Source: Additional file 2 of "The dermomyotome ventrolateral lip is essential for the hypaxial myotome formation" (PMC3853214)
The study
The authors use GFP labelling, time-lapse confocal microscopy and surgical ablation in chick embryos to study the ventrolateral lip (VLL) of the dermomyotome, the epithelial sheet formed by the dorsal somite, and its role in forming the hypaxial myotome (early muscle of the ventrolateral body wall).

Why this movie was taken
It is part of the description of VLL cell movement in embryos without ablation. A GFP plasmid was electroporated into the lateral part of epithelial somites between the limb levels at about stage HH16. About 24 h later (about stage 20) the embryo was sliced and the living slice filmed on a confocal microscope with a 10x lens. Green is GFP in electroporated cells and their descendants; unlabelled tissue is black. Single panel, which the text describes as a transverse view; the frames carry no orientation labels. Images were taken every 10 min for 10-24 h; the exact length of this movie is not given and no clock is printed. Scale bar 100 µm, printed in the first frame.

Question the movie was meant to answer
Do the GFP-labelled VLL cells change position over time, and if so, how and in which directions?

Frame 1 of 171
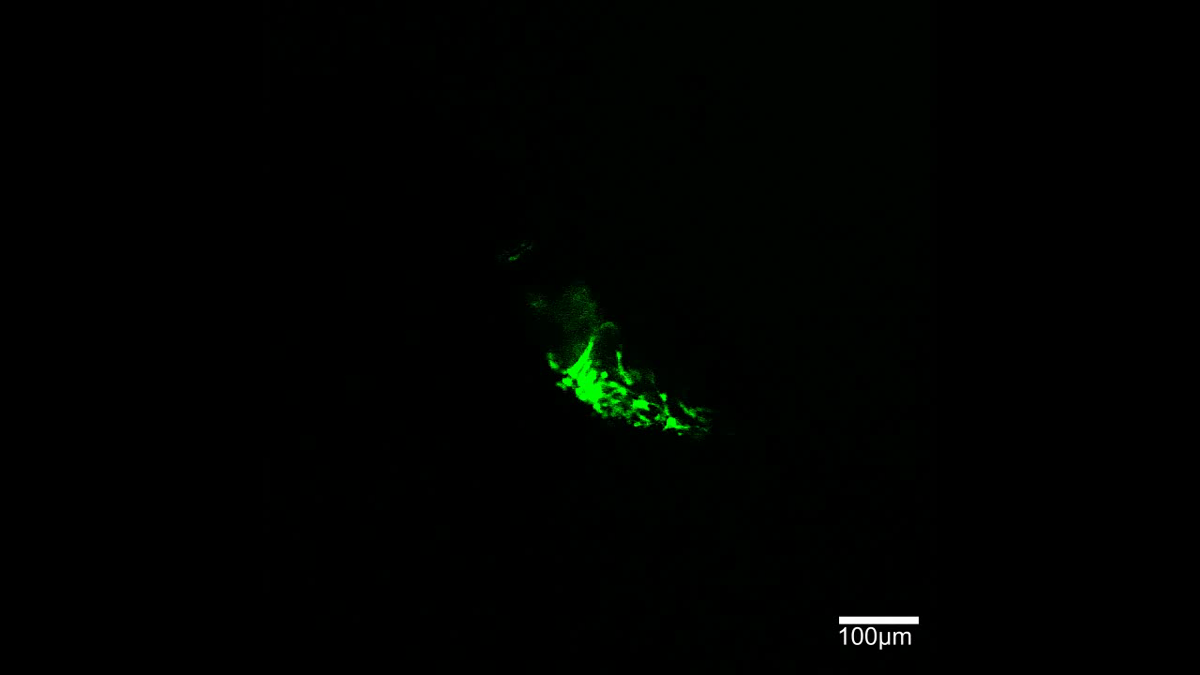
The labelled cells descend from the lateral epithelial somite and should lie in and around the ventrolateral lip, the growing ventral edge of the dermomyotome. From other work, this lip supplies the hypaxial myotome exclusively (PMC3935115); between the limbs, lips and myotomes together invade the somatopleure, the lateral body wall, whereas limb muscle progenitors detach and migrate singly (PMC13399026). Filming the intact slice asks whether lip cells themselves travel, and whether they go ventrally, inward to the myotome, or both.

At the start, the labelled population forms a continuous oblique band a little over 200 µm long with two textures. A brightfield recording of the same slice supplies the orientation: the packed end sits beside the somite, beneath the notch where trunk meets body wall, and the loose end points ventrolaterally along the ventral side of the body wall. At the packed end some cells are long, tapered and aligned side by side, as expected of cells still held in an epithelium. Toward the ventrolateral end, several are angular or spindle-shaped with thin processes, suggesting looser, perhaps motile cells. Without a muscle or epithelial marker, lip and myotome cannot be told apart. GFP reports ancestry only; gaps may hold unelectroporated neighbours, and brightness partly reflects plasmid dose.

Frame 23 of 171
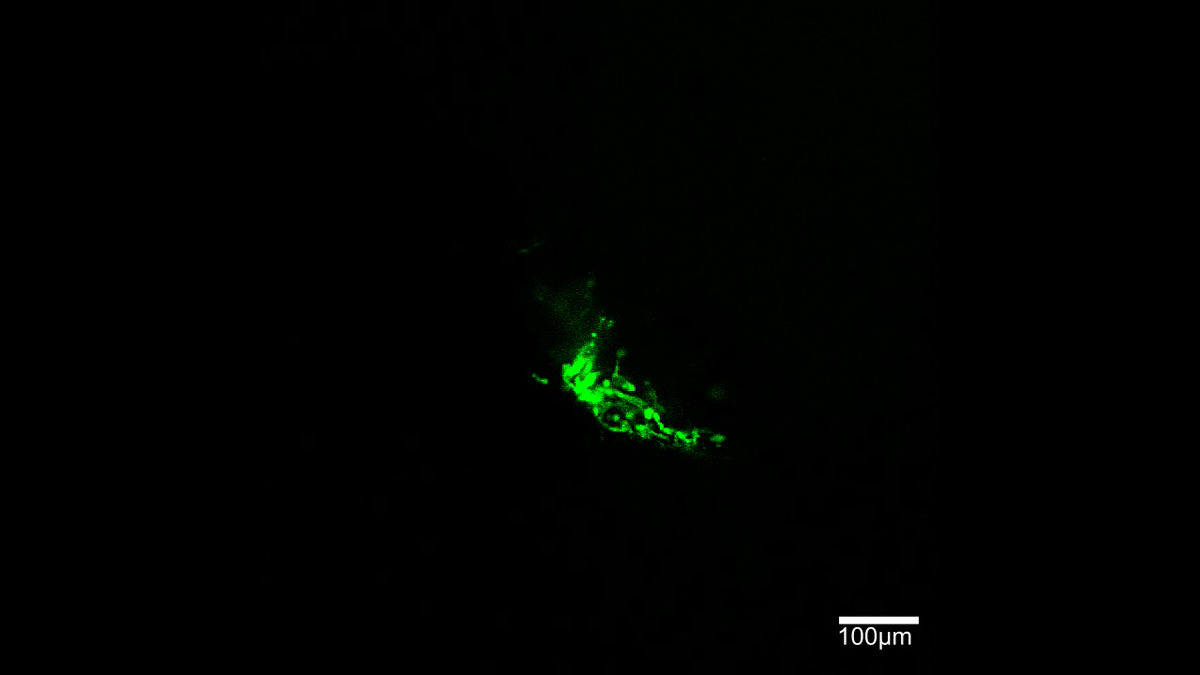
The body wall is bending ventrally and carries the loose, ventrolateral end of the labelled population with it, while the packed end beside the somite holds its place. The leading labelled cells end up about 20-30 µm farther from the packed end, but in brightfield the unlabelled tissue just ahead of them moves about 20 µm ventrally over the same period. That leaves only about 10 µm, mostly lateral, for the cells' own advance. Behind the leaders, angular cells give way to narrower ones strung along the band's axis, which fits cells intercalating or moving along a shared path, though a stretching tissue would align them too. I cannot follow one cell throughout, and some fade in and out, probably by crossing the focal plane.

In the packed group, the long tapered process thins early into a row of beads while its neighbours stay together. It may be retracting or fragmenting, and slice stress is possible. A long, faint cell lies along one edge of the middle region, perhaps an early muscle cell, but shape alone does not show differentiation.

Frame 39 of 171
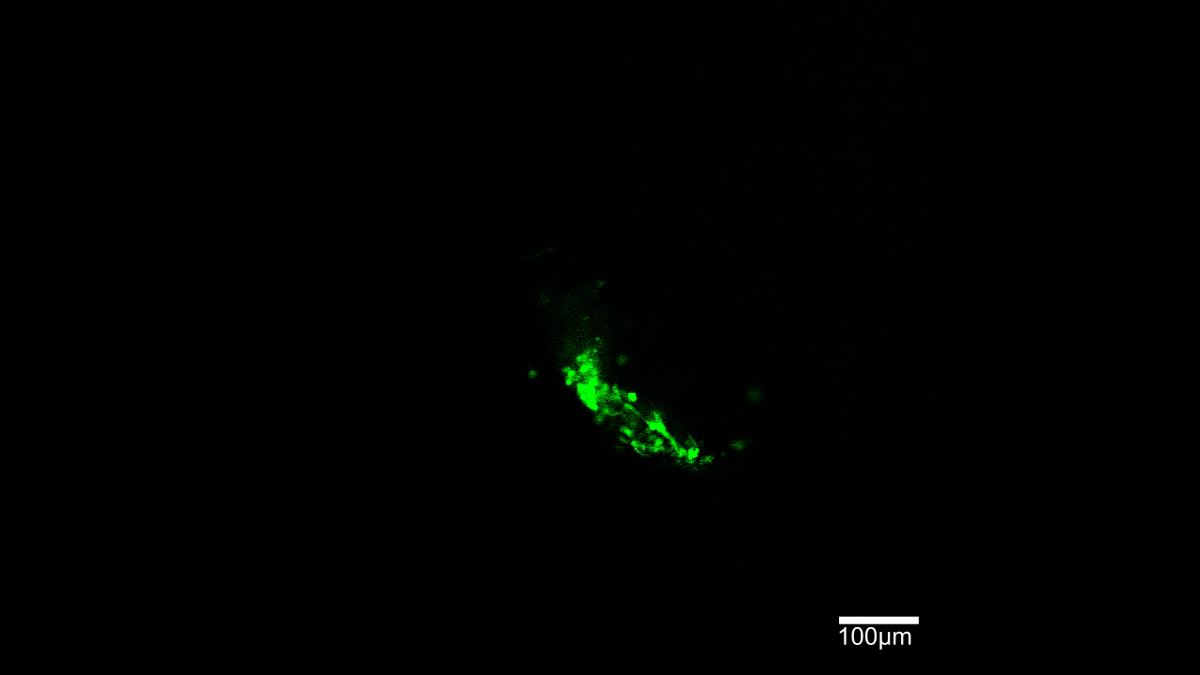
The body wall goes on bending ventrally and carries most of the labelled lip with it, while one isolated cell travels laterally on its own. The most advanced attached cell ends about 25 µm farther out, but the tissue just ahead moves about 20 µm, so little of this need be migration. The middle cells shift ventrally by roughly 20 µm, matching the surrounding tissue, and the packed core moves much less because it lies near the trunk, where the bend begins. The faint, isolated cell, probably deeper in the slice, behaves differently: it advances about 45 µm laterally while the tissue around it shifts only ventrally. This favours active migration, at close to 1 µm per minute if the images are 10 min apart.

In the middle region, one bright cell shortens, then appears as a spindle with thin processes along the band's axis, reaching toward the leading cells; it is probably moving or making contact. The long, faint cell noted earlier loses its clear outline, so its identification as early muscle is weaker; it may have been a process or left focus.

The packed group loses its tapered extensions and becomes clumpier, suggesting retraction, loosening of the epithelium or slice stress.

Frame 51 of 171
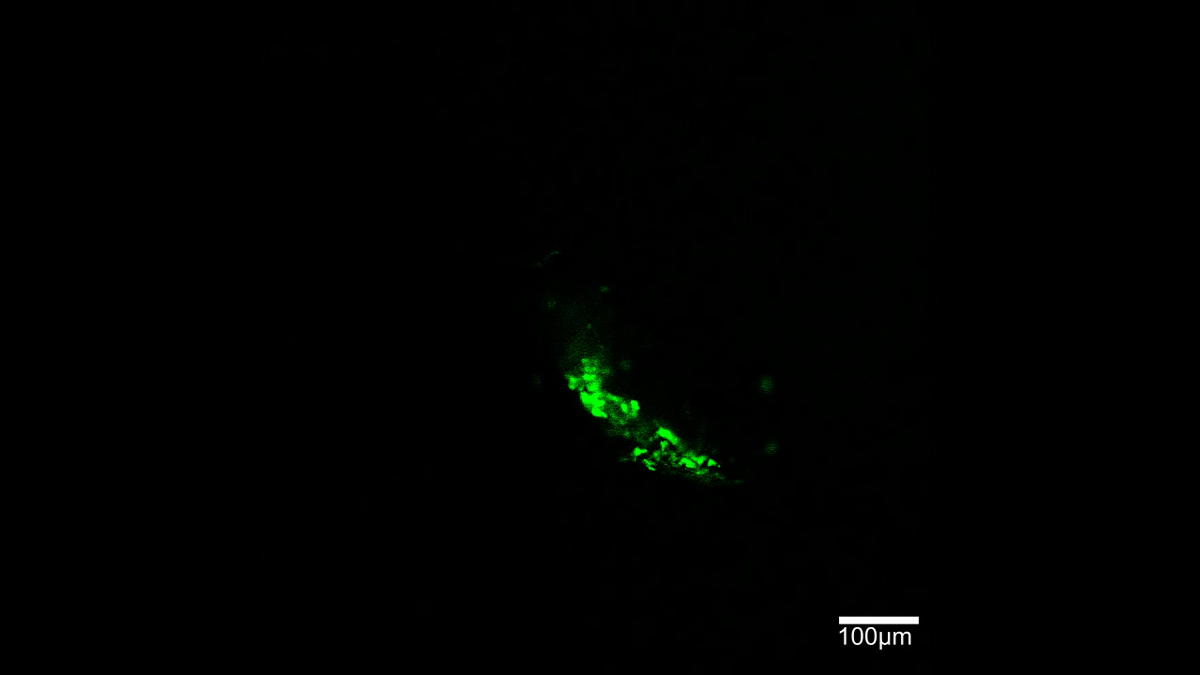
The labelled population is drawing out and separating into two domains, as the forward cells keep advancing while the packed group lags. The packed core and faint cells far behind it all shift about 8-10 µm the same way, so part of this motion is slice drift or bulk growth. The leading cells gain roughly 25 µm, leaving a modest advance of their own. Two faint isolated cells diverge, one moving about 40 µm outward and the other about 20 µm toward the opposite flank, which drift alone cannot explain.

The bright spindle briefly resolves into a round body touching an elongated one, then becomes an arched mass and finally a shorter, oblong shape. This could be a division or two overlapping cells, so my earlier reading as one cell is uncertain. Its thin links to the leading cells and packed group disappear early, probably by retraction or loss of focus. At the front, faint, thin profiles now lie along the path of advance; they may be protrusions or elongating cells, but muscle identity remains unproven.

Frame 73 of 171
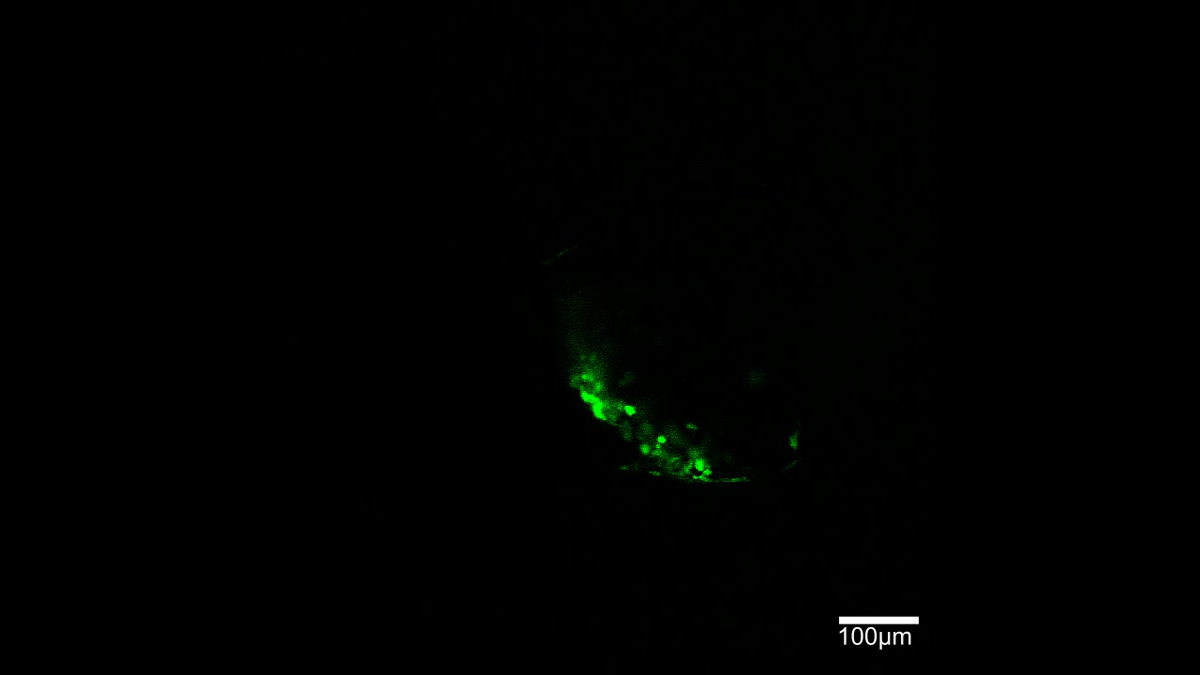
The bulk of the labelled population has stopped advancing and is changing shape instead, and the ventral bending of the body wall has also stopped. The bright front cluster and the packed core hardly move. In the middle, the oblong cell and an angular neighbour contract into compact, rounded bodies about midway through the interval. Rounding could precede division or follow lost adhesion or slice stress, but no daughter pairs are clear. Many cells also dim, perhaps as they leave the focal plane.

The isolated cell ahead of the front stays motile: it moves about 25-30 µm along a curved path, extends several processes, then elongates across its earlier heading. The tissue around it barely moves, so this favours active migration over passive carriage.

Thin profiles along the band's outer flank sharpen late, continuing past the front toward the isolated cell. This smooth contour makes my earlier reading of them as leading-cell protrusions less likely. In brightfield they lie exactly on the free ventral surface of the body wall, which is probably its coelomic face, since the surface ectoderm covers the opposite side. They are therefore probably flattened cells of, or on, the coelomic lining, either lateral plate cells that took up plasmid or somite descendants that reached the surface.

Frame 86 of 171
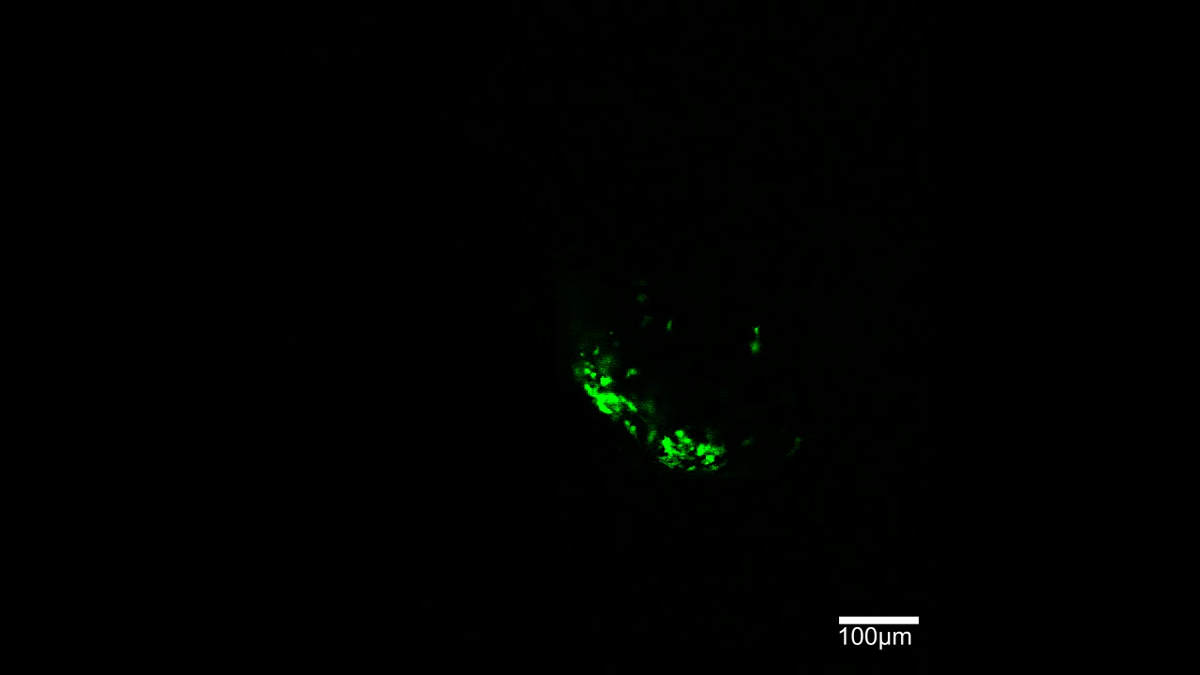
The forward cells crowd near the ventral surface of the body wall while the packed core stays nearly in place. Before the late jump in view, the front cells move outward by about 10 µm and the tissue beside them by nearly as much, so this crowding needs little migration. The deep isolated cell moves about 35 µm dorsally, away from the band; the surrounding body wall also moves about 10-20 µm this way, so only part is likely the cell's own migration. Its path runs through body-wall mesenchyme lateral to the band, toward the dorsal surface and not toward the myotome, which should lie on the medial side. Ahead of the front, the other isolated cell elongates, and a thin profile extends beyond it along the same curve, either a process or a second flattened cell.

The simultaneous sharpening of the cells and loss of the surface profiles near the end indicates refocusing to another depth, so newly visible cells need not have just arrived, and the front looks more compact partly for this reason. At this depth, angular cells with processes and a sparse chain still bridge core and cluster. The earlier dimming was therefore at least partly focus loss, and the two domains are less separate than I suggested.

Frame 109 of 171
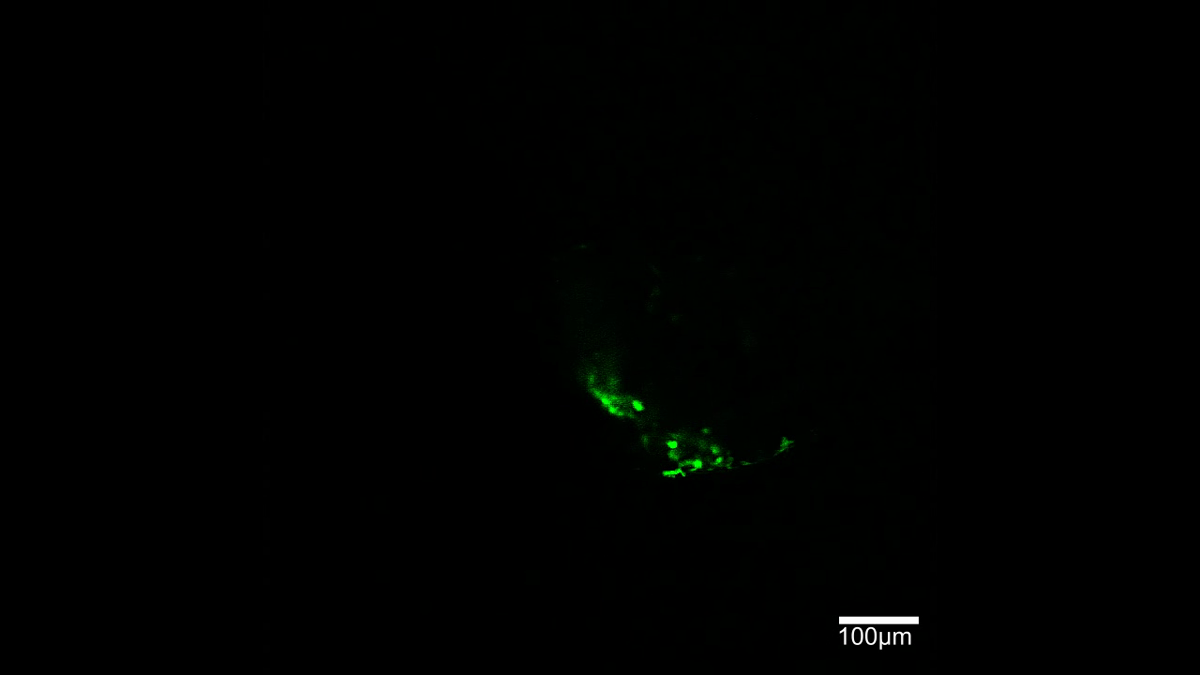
The forward cluster makes little real advance; cells at the body wall's ventral surface come back into view as the focus shifts again. By frames 94-97 the cluster's deeper cells dim and its outer edge appears about 10 µm farther out, while the tissue there hardly moves, so this edge is mostly the surface layer returning to focus. Short, branched cells and thin profiles lie along it and continue toward the isolated cell ahead. The branched cells adjoin the cluster, so they may be lip-derived cells using the surface as a track, or flattened cells of the coelomic lining. The isolated cell does not lead further: it drifts about 10 µm back toward the cluster, elongated at first, then branched, as though probing.

At the packed core's forward edge, a tapered cell about 25 µm long appears as a compact oval of about 16 µm from frame 94 onward, without visible daughters. The change coincides with the focus shift, so a different slice through the same cell could explain it. True rounding is possible, and the roughly 50 min that the oval persists here, if images are 10 min apart, does not exclude a cell in or near division. Several cluster cells also look compact.

The core holds its place. Both the bridging chain and the isolated cells in the body wall fade gradually, probably through focus drift or bleaching, so their disappearance does not show separation or death.

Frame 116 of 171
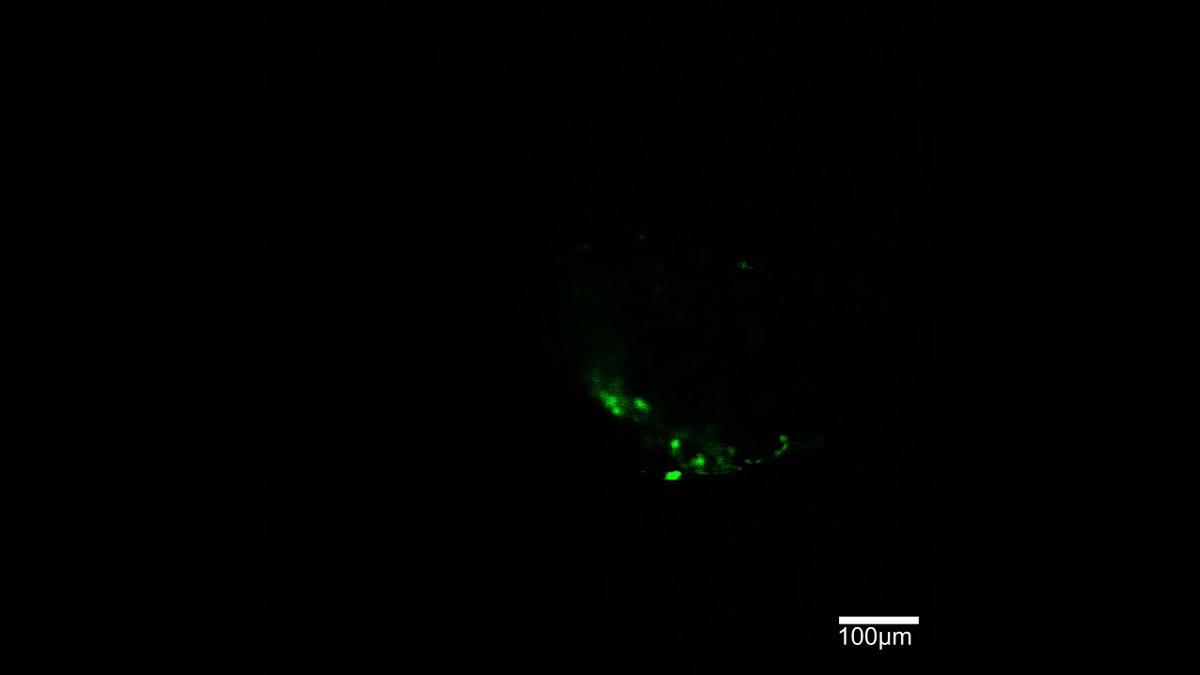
The labelled population makes no clear net advance; the main activity is shape change in cells along the body wall's ventral surface. The outermost flank cell first draws its extended, branched body into a fan tapering toward the cluster, then into a compact oval, shortening from about 30 to 20 µm with almost no displacement. It has probably retracted its processes and lost attachment; rounding before division is possible, but no daughters appear. The isolated cell ahead narrows from a branched form into a curved, beaded strand, still remodelling without progress.

A thin, nearly continuous profile about 55 µm long now runs beneath the cluster and toward that cell. It is sharp while core and cluster blur, so it lies at a different depth from most cluster cells. It follows the free ventral surface of the body wall, so flattened cells of the coelomic lining are at least as likely as lip cells on a track.

A cell newly visible dorsally in the body wall, far from the band, stays in place, so it probably came into focus and is not evidence of migration.

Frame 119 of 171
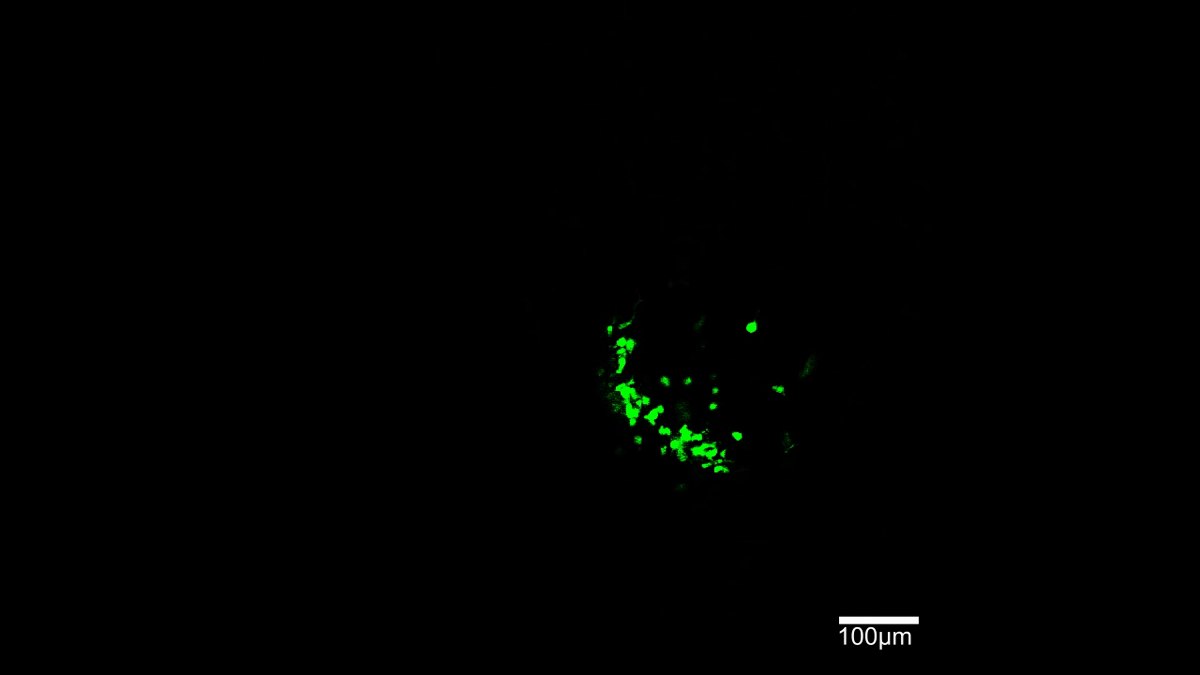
The labelled population did not reorganise this much in one step: dozens of cells sharpen at once, so the slice was almost certainly refocused to another depth, with a brightness change. The companion recording of this slice holds about seven increasingly blurred images between these two views, so roughly an hour and a quarter is probably missing here. Cells seen now need not have arrived, and position shifts across this jump cannot be read as migration.

The new depth shows a curved band about 230 µm long, in which clumps and small cells bridge the core and forward cluster. The fading since frame 86 was therefore largely focus loss, not bleaching or cell death, and my frame 51 reading of two separating domains is weaker still. Many cells are compact, with few processes, whereas one at the far rear trails a thin process about 35 µm long.

Several separate, mostly rounded cells occupy the band's concave side, some 50-100 µm away. This places them laterally in the body-wall mesenchyme, on the side away from the expected myotome. They may be somite descendants that left the lip singly, such as endothelial or muscle progenitors, or detached, stressed cells. The flattened surface profiles and compact flank cell are gone from view, consistent with their lying at a different depth.

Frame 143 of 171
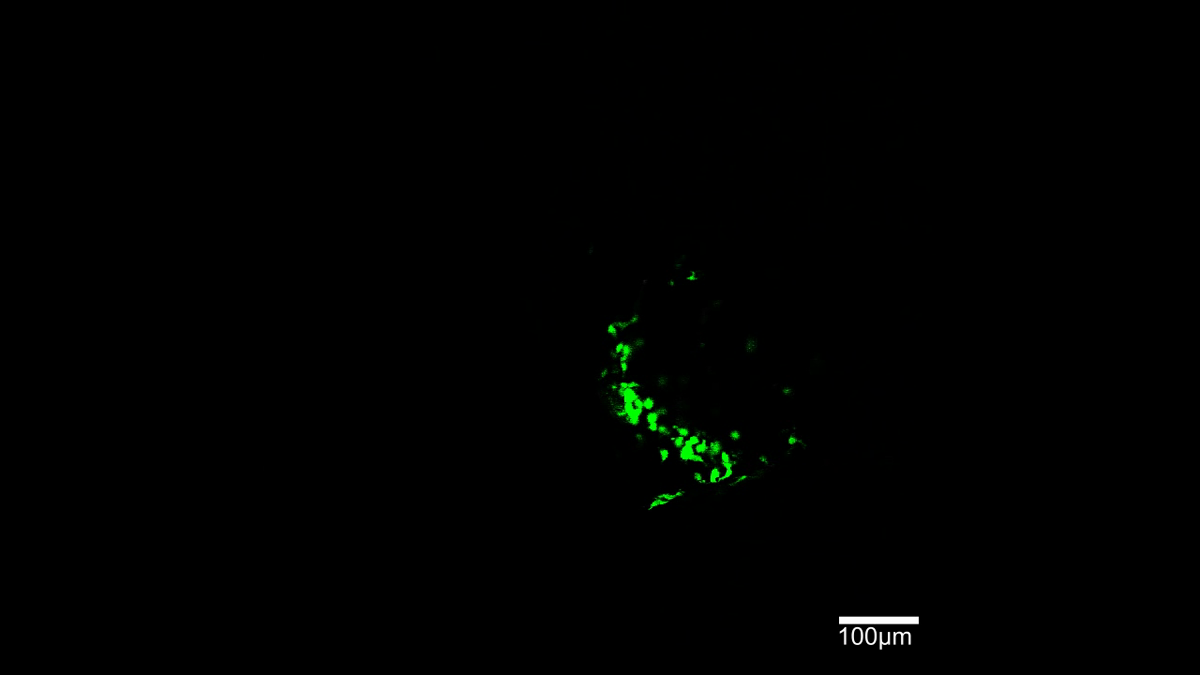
The forward end of the labelled population is carried ventrally with the body wall while its tip cells loosen against the ventral surface. The front edge moves about 10-15 µm ventrally and gains nothing laterally; the unlabelled tissue beside it moves about as far, and the packed core shifts only about 5 µm, so no migration of the front is needed. From about frame 131 the tip changes from short, crowded cells to separate bodies, and one cell ends as a curved strand about 30 µm long. This fits cells loosening and spreading at the lip's growing end, although a slow focus drift contributes.

That drift shows as the rounded cells lateral to the band dim nearly in place by frame 131, so they show no migration, while a surface profile sharpens into a spindle-shaped strand about 45 µm long. This profile also moves outward by about 15 µm, as its tissue does, and slides somewhat along the surface toward the trunk, or a sloping sheet enters focus.

Between core and front, an angular clump resolves into compact bodies; division and overlapping cells separating are both possible.

